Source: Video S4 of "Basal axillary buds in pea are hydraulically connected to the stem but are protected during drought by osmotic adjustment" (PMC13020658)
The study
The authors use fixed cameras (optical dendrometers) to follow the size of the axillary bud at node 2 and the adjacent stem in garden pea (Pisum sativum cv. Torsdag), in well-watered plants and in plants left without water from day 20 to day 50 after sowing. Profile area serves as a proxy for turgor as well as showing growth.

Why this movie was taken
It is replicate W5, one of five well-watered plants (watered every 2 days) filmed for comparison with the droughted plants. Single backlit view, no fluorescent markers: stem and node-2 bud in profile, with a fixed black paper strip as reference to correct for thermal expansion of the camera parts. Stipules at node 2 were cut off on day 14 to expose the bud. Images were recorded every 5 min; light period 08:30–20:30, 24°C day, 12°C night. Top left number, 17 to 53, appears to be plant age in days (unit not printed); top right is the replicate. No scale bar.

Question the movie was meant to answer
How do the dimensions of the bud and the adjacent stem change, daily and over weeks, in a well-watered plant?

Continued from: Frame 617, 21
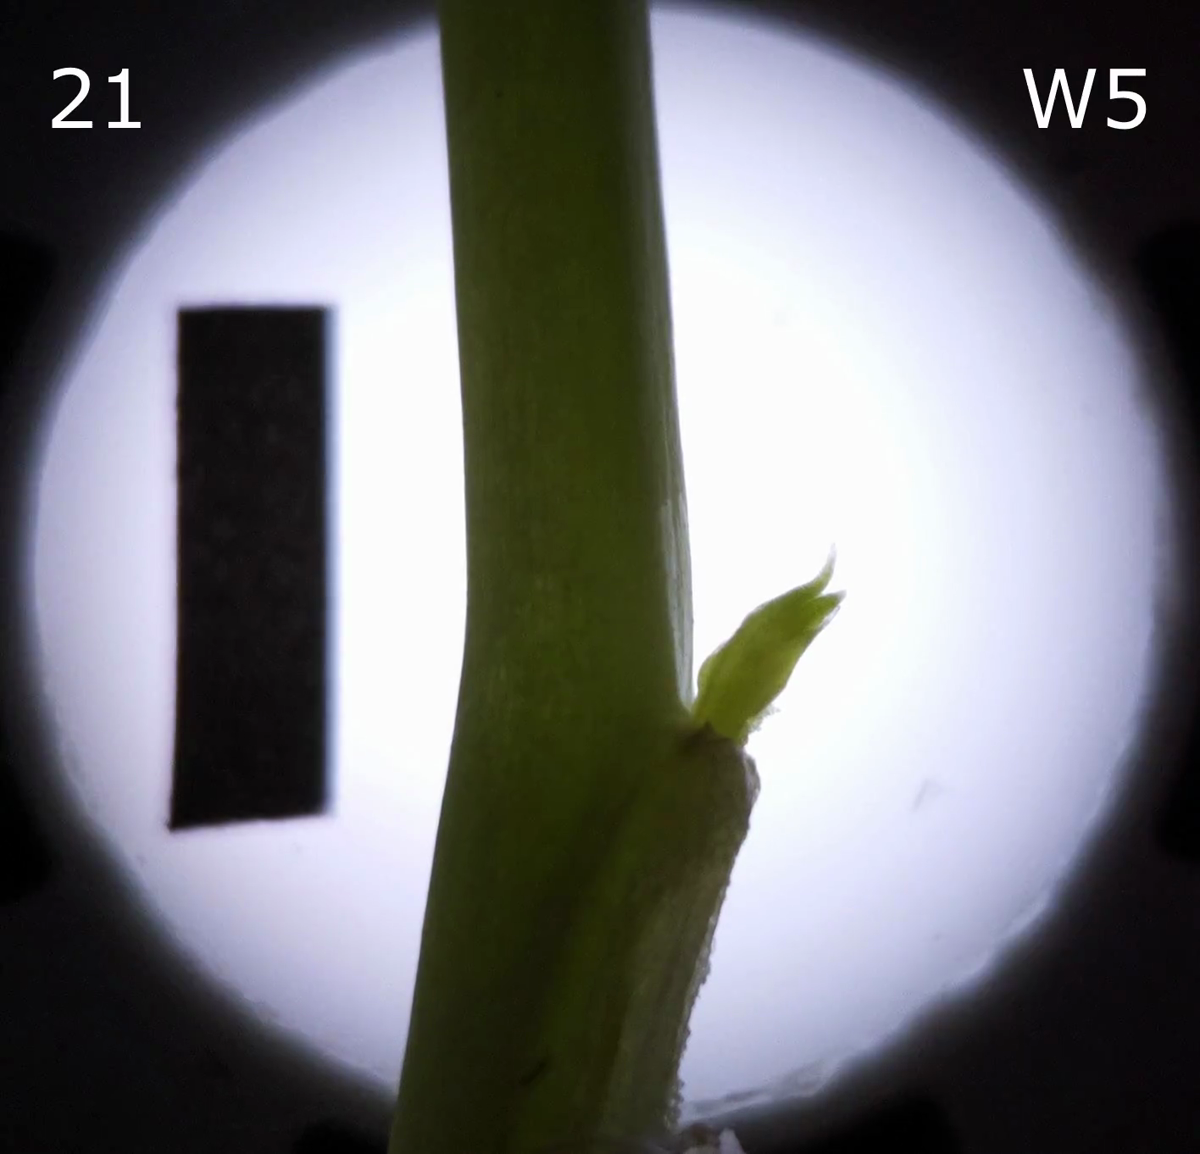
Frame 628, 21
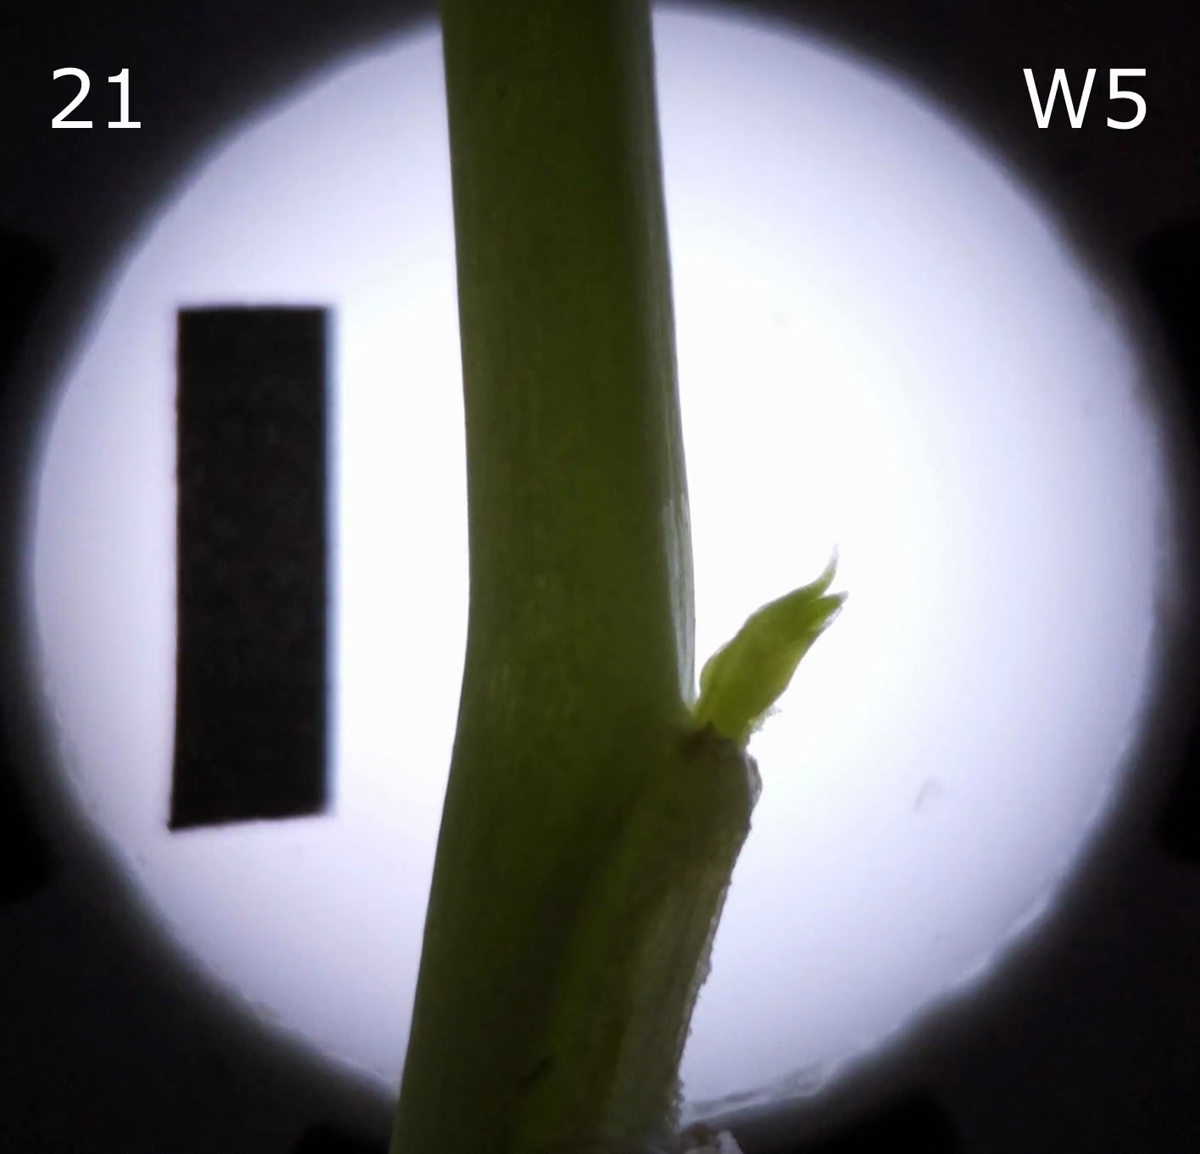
The bud and stem hold their size over this short interval on day 21, so neither growth nor a turgor change can be read by eye. The stem's two flanks and the bud shift together toward the bud side by about 1% of the stem's width, while the reference strip stays put. Because the flanks keep their spacing and the bud keeps its length and angle, the whole shoot has swayed slightly without its tissues swelling or shrinking. Slow bending or changing load from the growing shoot above could cause this, but the frames do not show which.

The bud's leaf organs remain folded and unwrinkled, with no internode emerging. That fits a hydrated bud that is still dormant or nearly so, with the stem's water supply keeping pace with loss. The cut stipule base shows no clear further shrinkage, so its drying is slow on this timescale or nearly complete.

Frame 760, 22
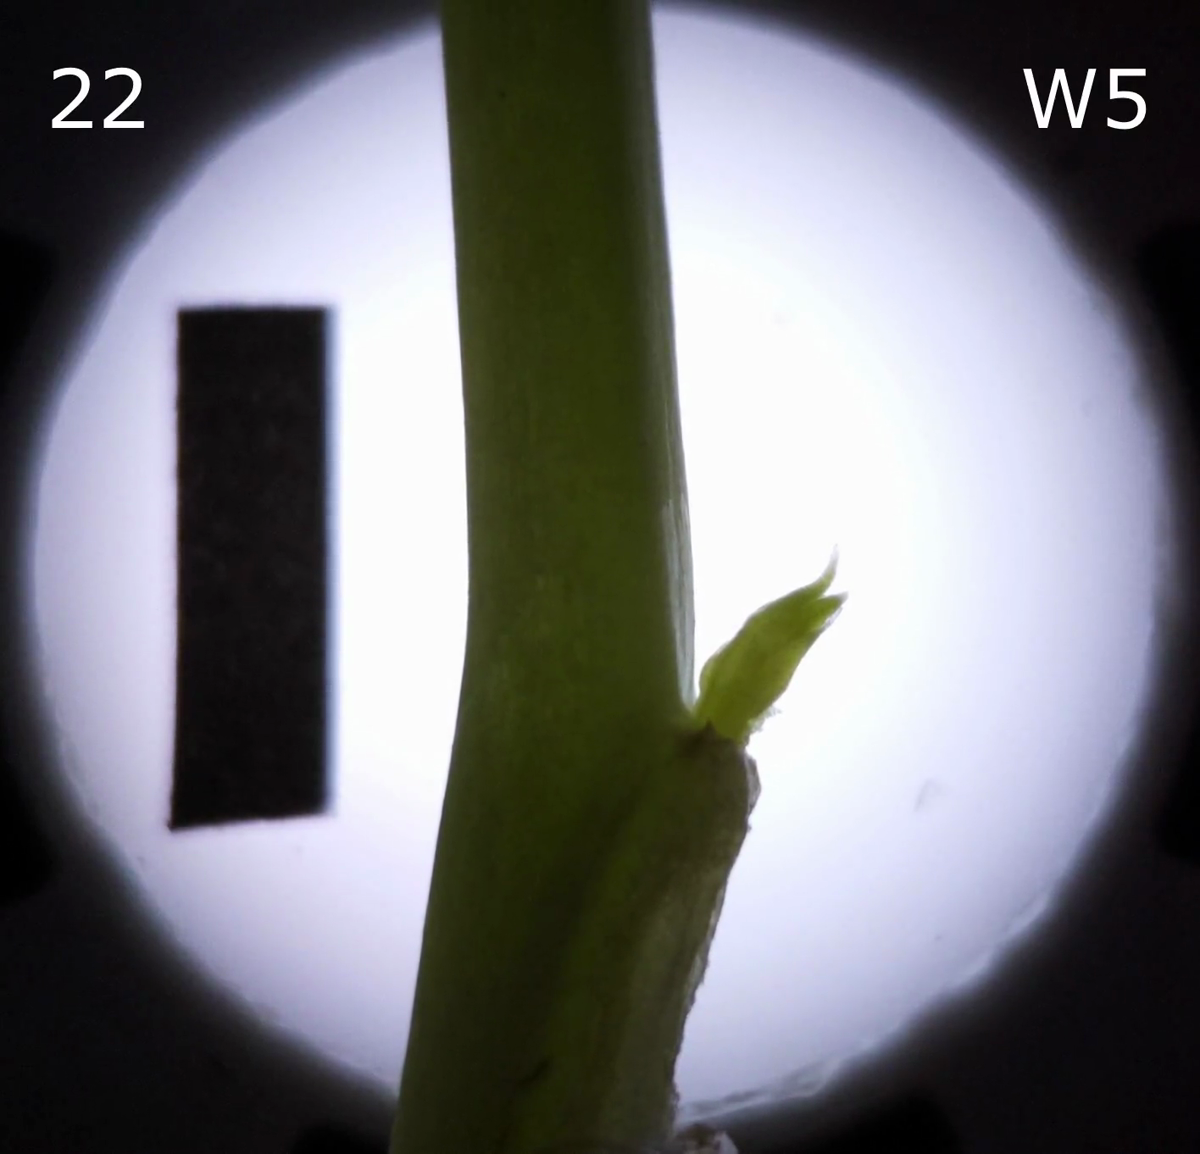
The bud remains dormant, or nearly so, into day 22, while the cut stipule base below it goes on drying. The bud's tips stay the same distance from its base, and its leaf organs remain folded and unwrinkled, so neither outgrowth nor loss of turgor can be read by eye. The stem flanks above the node also keep their spacing, consistent with xylem supply still matching transpiration.

The lower edge of the stipule remnant draws in gradually toward the stem, by about 2% of the stem's width, while the opposite stem flank barely moves. Its papery margin also stands out a little more from the tissue beneath. Dead or dying cells at the cut are probably losing water and collapsing, faster than the surrounding tissue can replace it. This supports slow drying over the alternative I raised earlier, that it was nearly complete. Because the shrinkage stays local, it should not be mistaken for a daily contraction of the stem.

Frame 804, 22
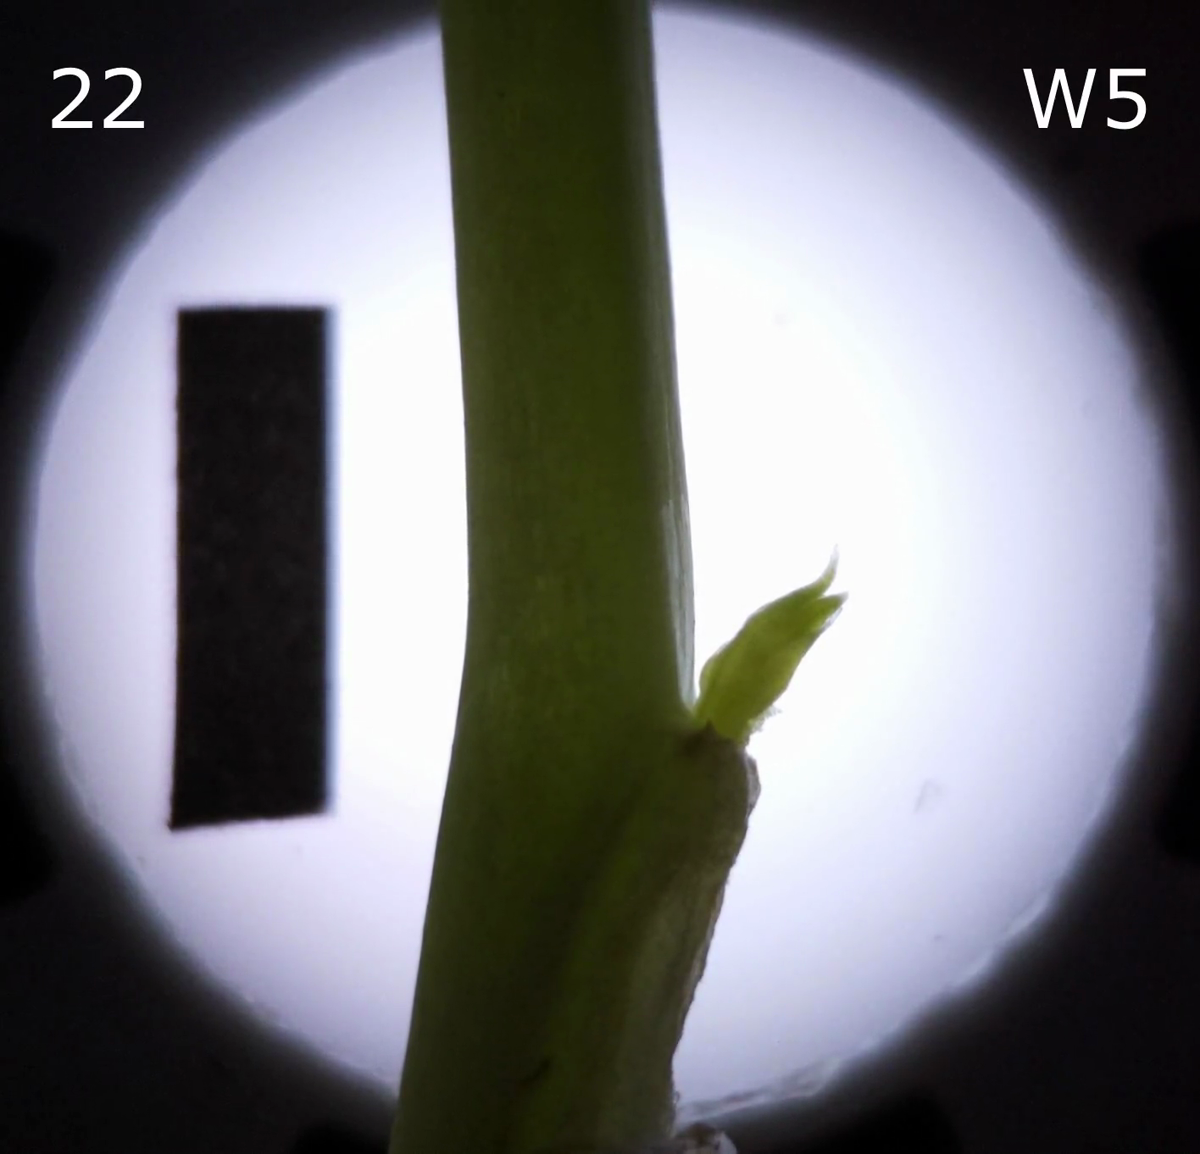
The bud and stem hold a steady size through this part of day 22, so neither growth nor a turgor change can be read by eye. The bud's tips keep their distance from the base, and its outer leaf organs stay folded and unwrinkled with no internode emerging. The stem's flanks also keep their spacing above the node, which is consistent with xylem supply keeping up with transpiration, although swelling or shrinkage of a percent or so could still be hidden.

The cut stipule base shows at most a trace of further retreat along its lower edge, too small to call an event. Its drying has therefore slowed or become intermittent since the last interval, probably because the exposed dead cells have already lost most of their water. The living bud beside it shows no matching shrinkage, so the water loss still looks confined to the wound. The cause of the bud's continued quiescence cannot be read from these frames.

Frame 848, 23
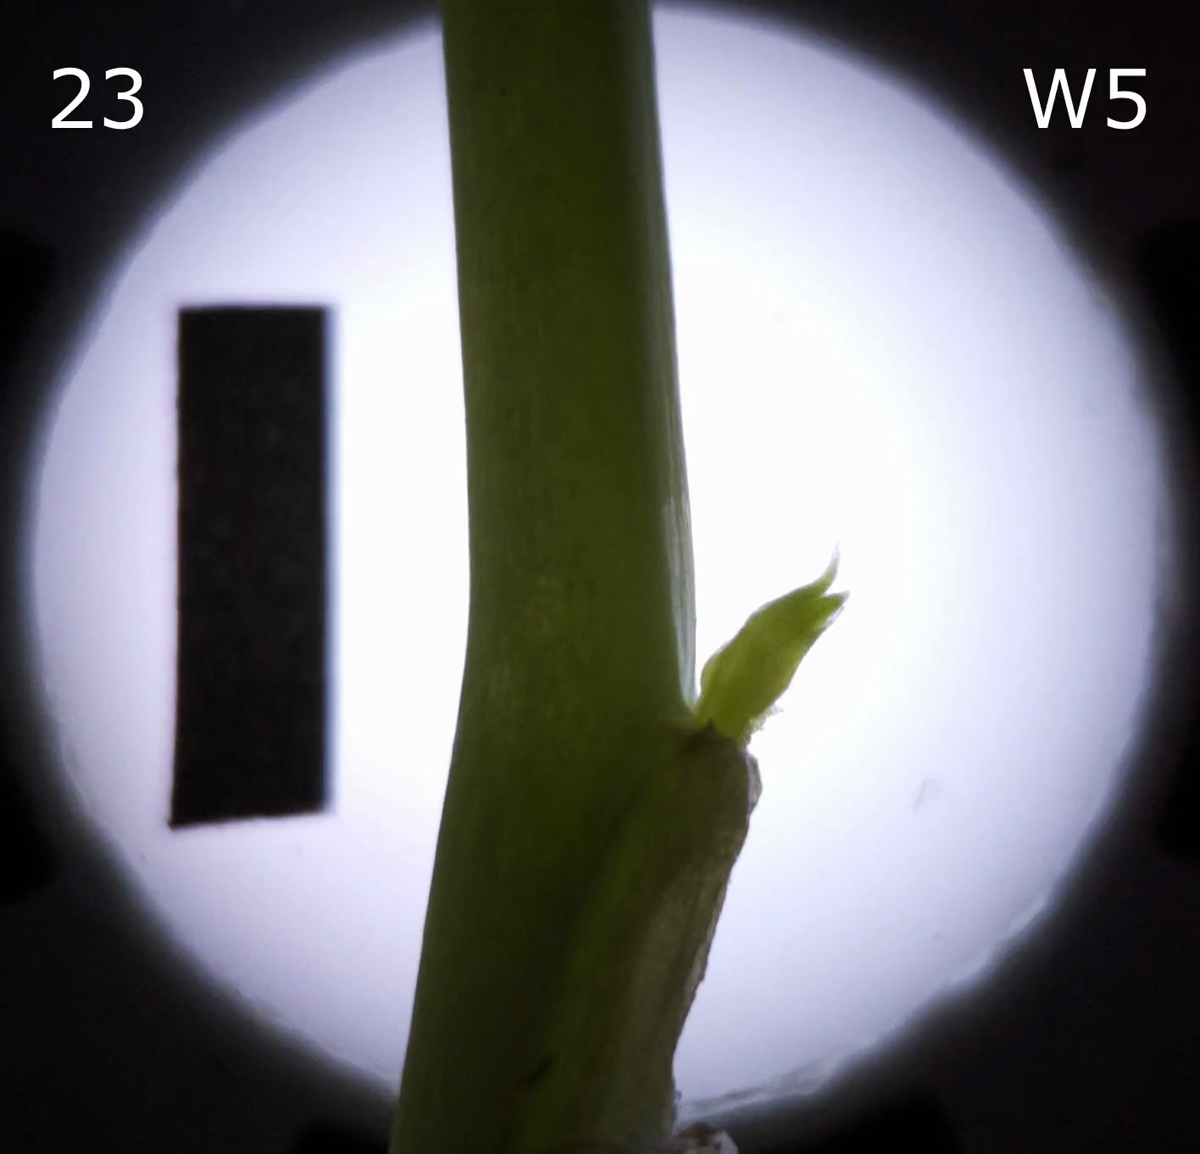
The bud and stem keep their size as the plant passes from day 22 to day 23, so neither net growth nor a turgor change can be read by eye. Both stem flanks, the bud and the cut stipule base shift together toward the bud side by less than 1% of the stem's width, which is a trace of sway at most. The flanks keep their spacing, consistent with water uptake still balancing transpiration, although a daily swing of about a percent could be hidden.

The bud's tips stay the same distance from its base, and its folded outer organs show no wrinkling and no emerging internode. Ample water has therefore not been enough to start outgrowth so far. Restraint by the growing shoot above is the likely reason, but the frames do not test it. The stipule remnant shows no clear further retreat, which supports drying that has slowed at the wound.

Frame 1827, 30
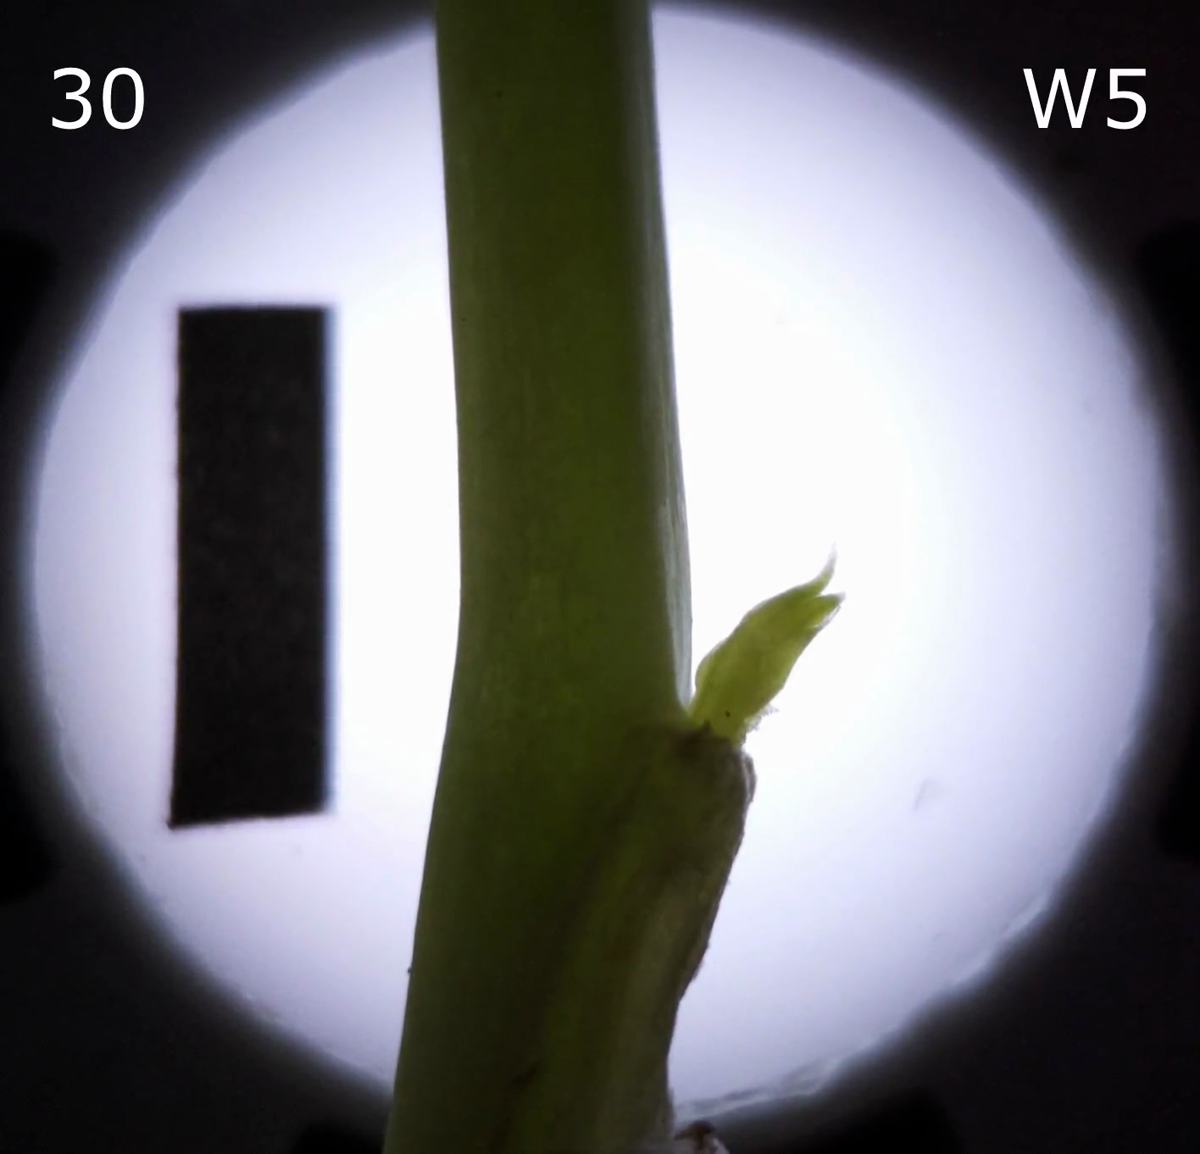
The stem has probably thickened slightly over the past week, while the bud beside it has stayed dormant or nearly so. The flank opposite the bud has moved outward by about 4% of the stem's width, but the bud-side flank has moved the same way by only half as much or less. The profile is therefore about 2–3% wider, with a slight lean added. The extra width built up day by day and persists through the latest day–night cycle, which favours irreversible growth over a passing turgor change, although slight rotation of an angular pea stem could mimic it. Cell expansion and added vascular tissue are likely sources, but neither is visible here.

The bud moves with the node and its length is unchanged; its leaf organs remain folded and unwrinkled. Resources are thus probably going mainly to the main shoot. The stipule remnant is darker and smoother. Beside the bud its edge has moved little relative to the stem, but its lowest visible part has drawn in by about another 4% of the stem's width, mostly in the first few days after day 23. Drying therefore finished first next to the bud and later further down.

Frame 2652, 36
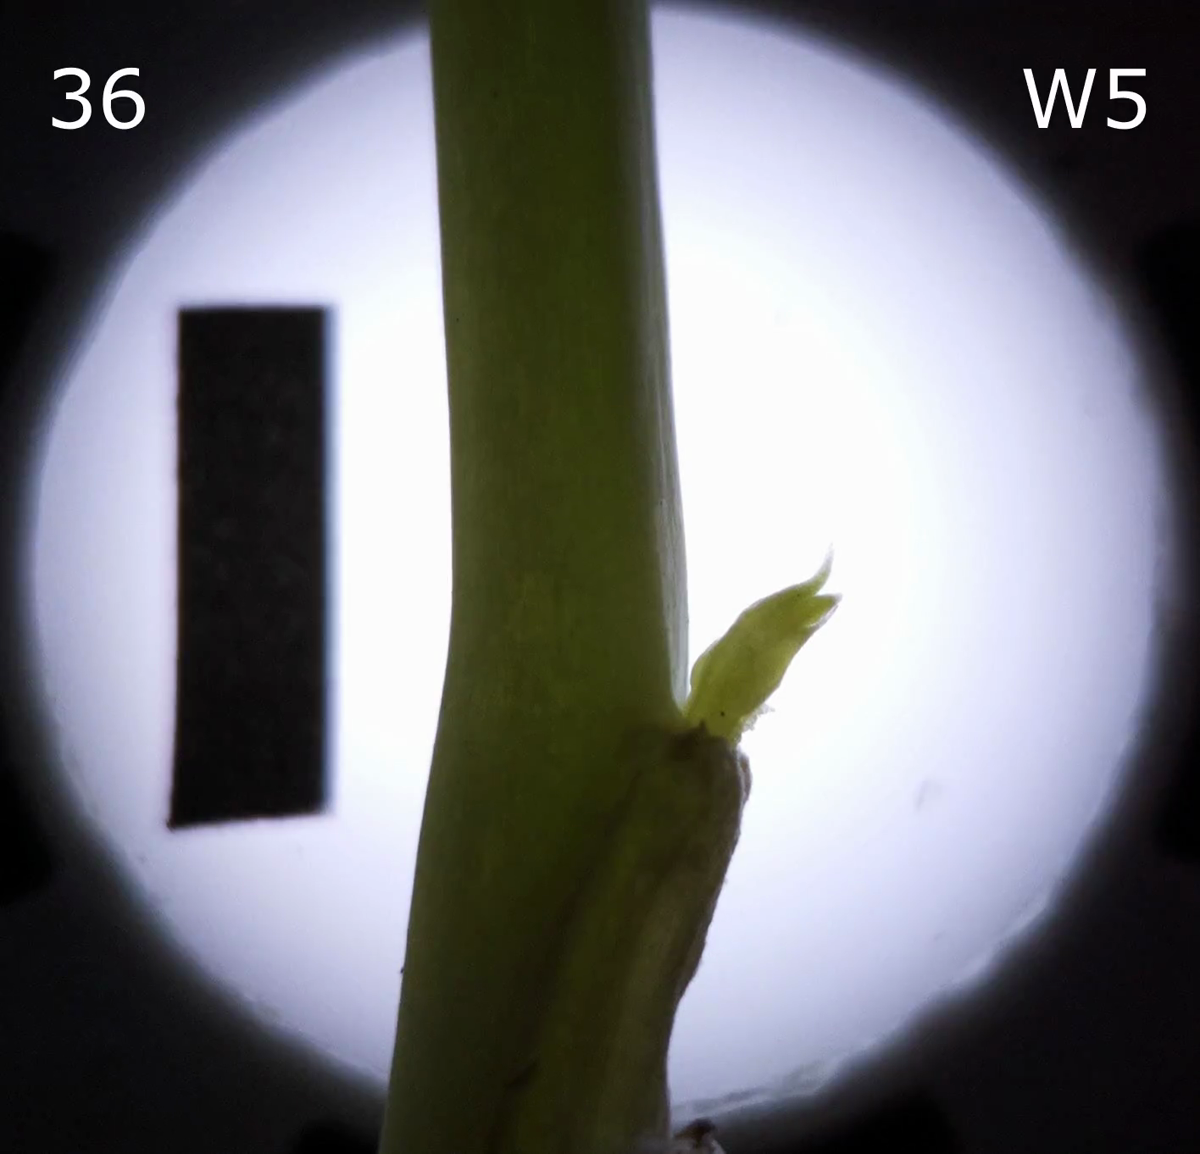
The stem has probably thickened a little more between days 30 and 36, while the bud has stayed dormant or nearly so. The flank opposite the bud has moved outward by roughly 3–4% of the stem's width, but the bud-side flank has followed by only about half as much, leaving the profile around 2% wider with a slight lean. The extra width holds through the last day–night cycle, so it is more likely irreversible growth than turgor. A small blemish on the outer flank below the node stays on the outline, which makes stem rotation a weaker alternative. Cell enlargement and added vascular tissue could both contribute, though neither is visible here.

The bud has moved with the node without lengthening, and its organs remain folded and unwrinkled. Its quiescence despite regular watering suggests that water supply alone is not what limits it; inhibition by the main shoot is likely but untested here. The dried stipule base moves with the stem, consistent with largely completed drying.

